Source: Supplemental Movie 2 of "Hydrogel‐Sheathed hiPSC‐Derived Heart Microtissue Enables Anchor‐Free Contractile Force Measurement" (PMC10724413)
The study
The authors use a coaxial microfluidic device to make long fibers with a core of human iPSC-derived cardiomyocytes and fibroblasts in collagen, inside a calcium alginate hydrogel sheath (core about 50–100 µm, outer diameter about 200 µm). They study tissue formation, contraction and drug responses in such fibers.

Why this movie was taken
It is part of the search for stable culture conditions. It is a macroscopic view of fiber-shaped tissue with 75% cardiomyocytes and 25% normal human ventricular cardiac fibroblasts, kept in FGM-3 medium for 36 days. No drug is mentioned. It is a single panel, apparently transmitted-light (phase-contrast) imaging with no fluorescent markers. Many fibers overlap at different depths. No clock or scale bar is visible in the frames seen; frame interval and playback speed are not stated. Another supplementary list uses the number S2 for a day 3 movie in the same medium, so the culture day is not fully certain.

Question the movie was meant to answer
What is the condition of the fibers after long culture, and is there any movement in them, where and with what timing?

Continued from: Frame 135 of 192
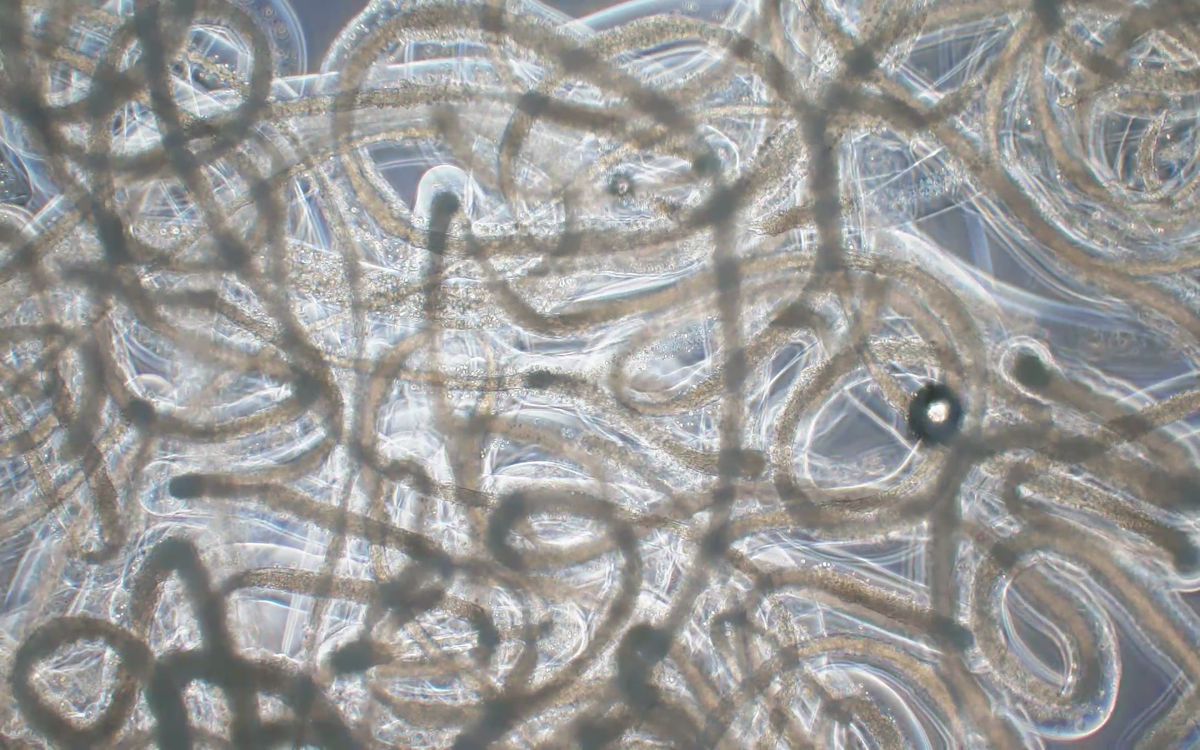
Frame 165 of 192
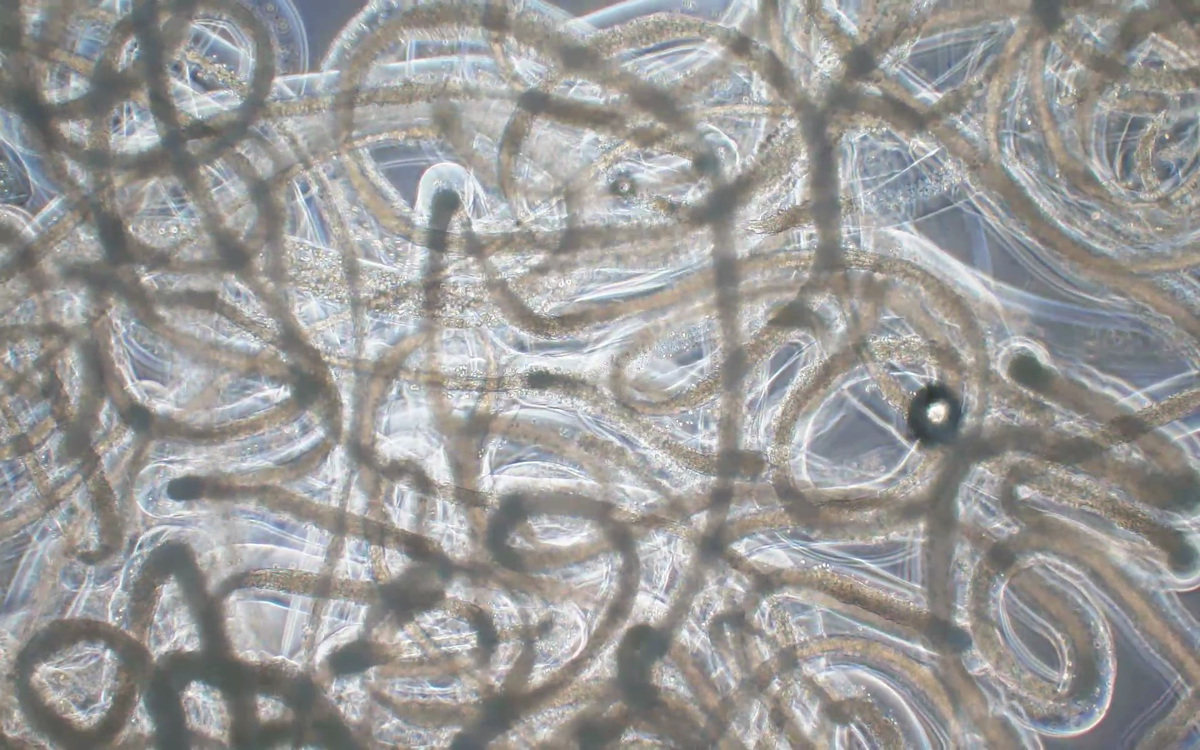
The tissue keeps its several rhythms, with no visible breaks or thinning. The upright central cord strokes near frames 141, 149 and 158, each time by about a fifth of its core width, as strongly as before; it is then at rest until the end of the interval. The arched cord strokes near 137, 145, 154 and 163. The free end above the arch, beating more slowly, has slipped so far that its stroke at 162 now comes just before the arch's next one. A slip of nearly a whole beat between touching neighbours is hard to explain by delayed mechanical transfer, and supports separate pacemakers.

Near the large bubble, the free tip draws in along its axis at about frame 163 and springs back toward the bubble over the last two frames, by about a fifth of a core width. The curled cord below shifts a little the same way, while the bubble and the distant ring barely move. The tip's return fits recoil after a twitch, with stretched collagen and alginate restoring its length once calcium has been taken back up. The tip and curled cord may be linked through touching sheaths, so which of them generates the force remains open.

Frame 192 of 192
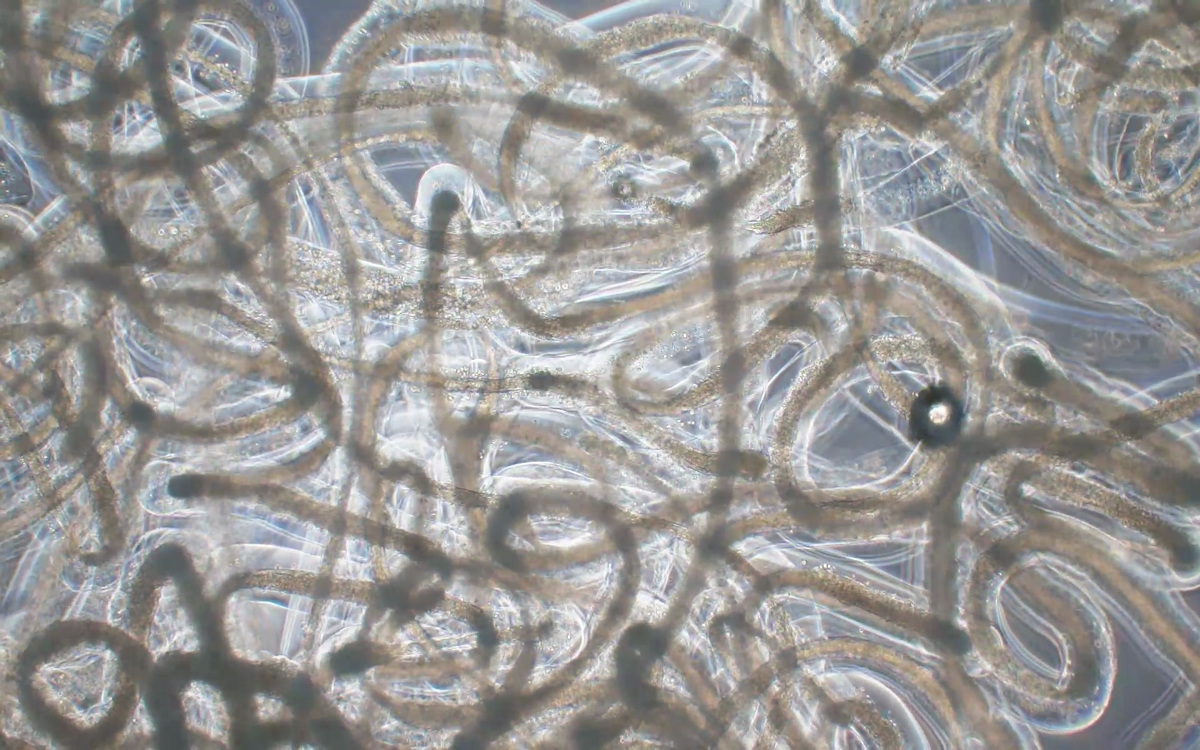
The clip ends with the tissue still beating: the arched cord strokes near frames 171, 181 and 190, and the upright central cord near 166, 175 and 183, with another stroke starting in the last frames. The free end above the arch strokes within a frame of the arch again near 172 and 182. These neighbours began in step, drifted apart and have come back together, as two independent oscillators with slightly different periods would.

The curled cord below the large bubble makes the largest single movement. It lies lowest near frames 184 and 185, then rises toward the cords above it by about a third of its core width, mostly within two frames, while the bubble and nearby free tip hardly move. It has started back before the end. This cord carries two rhythms, one near eight frames and one near ten, so its rise could be a stroke or the recoil from one.

The movement shows living, excitable myocytes in several cords. It does not show that every cord contracts itself, because touching sheaths pass on pulls. Different persistent periods make separate pacemakers in separate sheaths the best explanation. The cords keep their thickness and rounded tips, and the unknown frame interval rules out a rate in real time.

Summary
Cardiomyocytes, fibroblasts and collagen form compact cords inside soft alginate sheaths, and much of this tissue beats, at several different rates. The arched cord beside the ring makes 21 strokes, one about every nine frames. The free end just above it strokes about every 9.6 frames. The upright central cord, its curved neighbour and the wide loop beyond the capped end make 23 strokes together, about one per 8.1 frames. The free tip near the large bubble follows a rhythm of about 10.2 frames, the upper-left loops about 7.3, and patches elsewhere about 6.3. Strokes of the arched and central cords last two to three frames, with rest between. Probably, spontaneously firing myocytes release calcium together, sarcomeres shorten, and collagen and alginate recoil as calcium is taken back up.

Most cords carry more than one rhythm, because touching sheaths pass on each other's pulls. Recovery is not wholly elastic: the cord below the arch slides slowly away, mostly around frames 85–110, and the small central bubble ends displaced. No cord visibly breaks or thins.

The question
The movie largely answers this. Gross structure stays continuous, with rounded tips, from first frame to last. Movement occurs across most of the field, in regional rhythms with about a 1.6-fold spread of periods. Within the central group, peaks agree to within one frame on every beat. Between cords there is no common timing: the arch and the free end above it coincide near frames 26–44, are three frames apart near 131–140, and nearly coincide again by 172. Drift or rocking medium would impose one rhythm, so beating by living myocytes is much the best explanation.

Viability of every cord, beat rate in real time and change since early culture cannot be judged. The other movies in the same set match the list that gives day 36 for this one, which supports that day without proving it.

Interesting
1. Neighbouring cords touch and tug each other, yet do not lock. Pairs of non-touching spheroids of the same 75:25 mix can synchronise through a shared mechanical load when compressed [PMC8313529], so mechanical coupling here is probably too weak, or the sheaths too soft. I am confident of the different rates, less so of the reason. Calcium imaging while pressing two fibers together would test it.

2. The central cords beat together although some move in opposite directions. This could be one long conducting cord looping through the field, or one strong cord pulling others. The synchrony is firm, its source is not. Tracing a single fiber with calcium imaging, and cutting it midway, would distinguish these.

3. As the cord below the arch slides away, the near limb of the arch swings two to three times further than in the earliest beats. A contact may be giving way under repeated tugs, or gel may simply be settling. The link is only a coincidence in time. Repeating the recording with a myosin inhibitor such as blebbistatin would show whether contraction drives the slide.

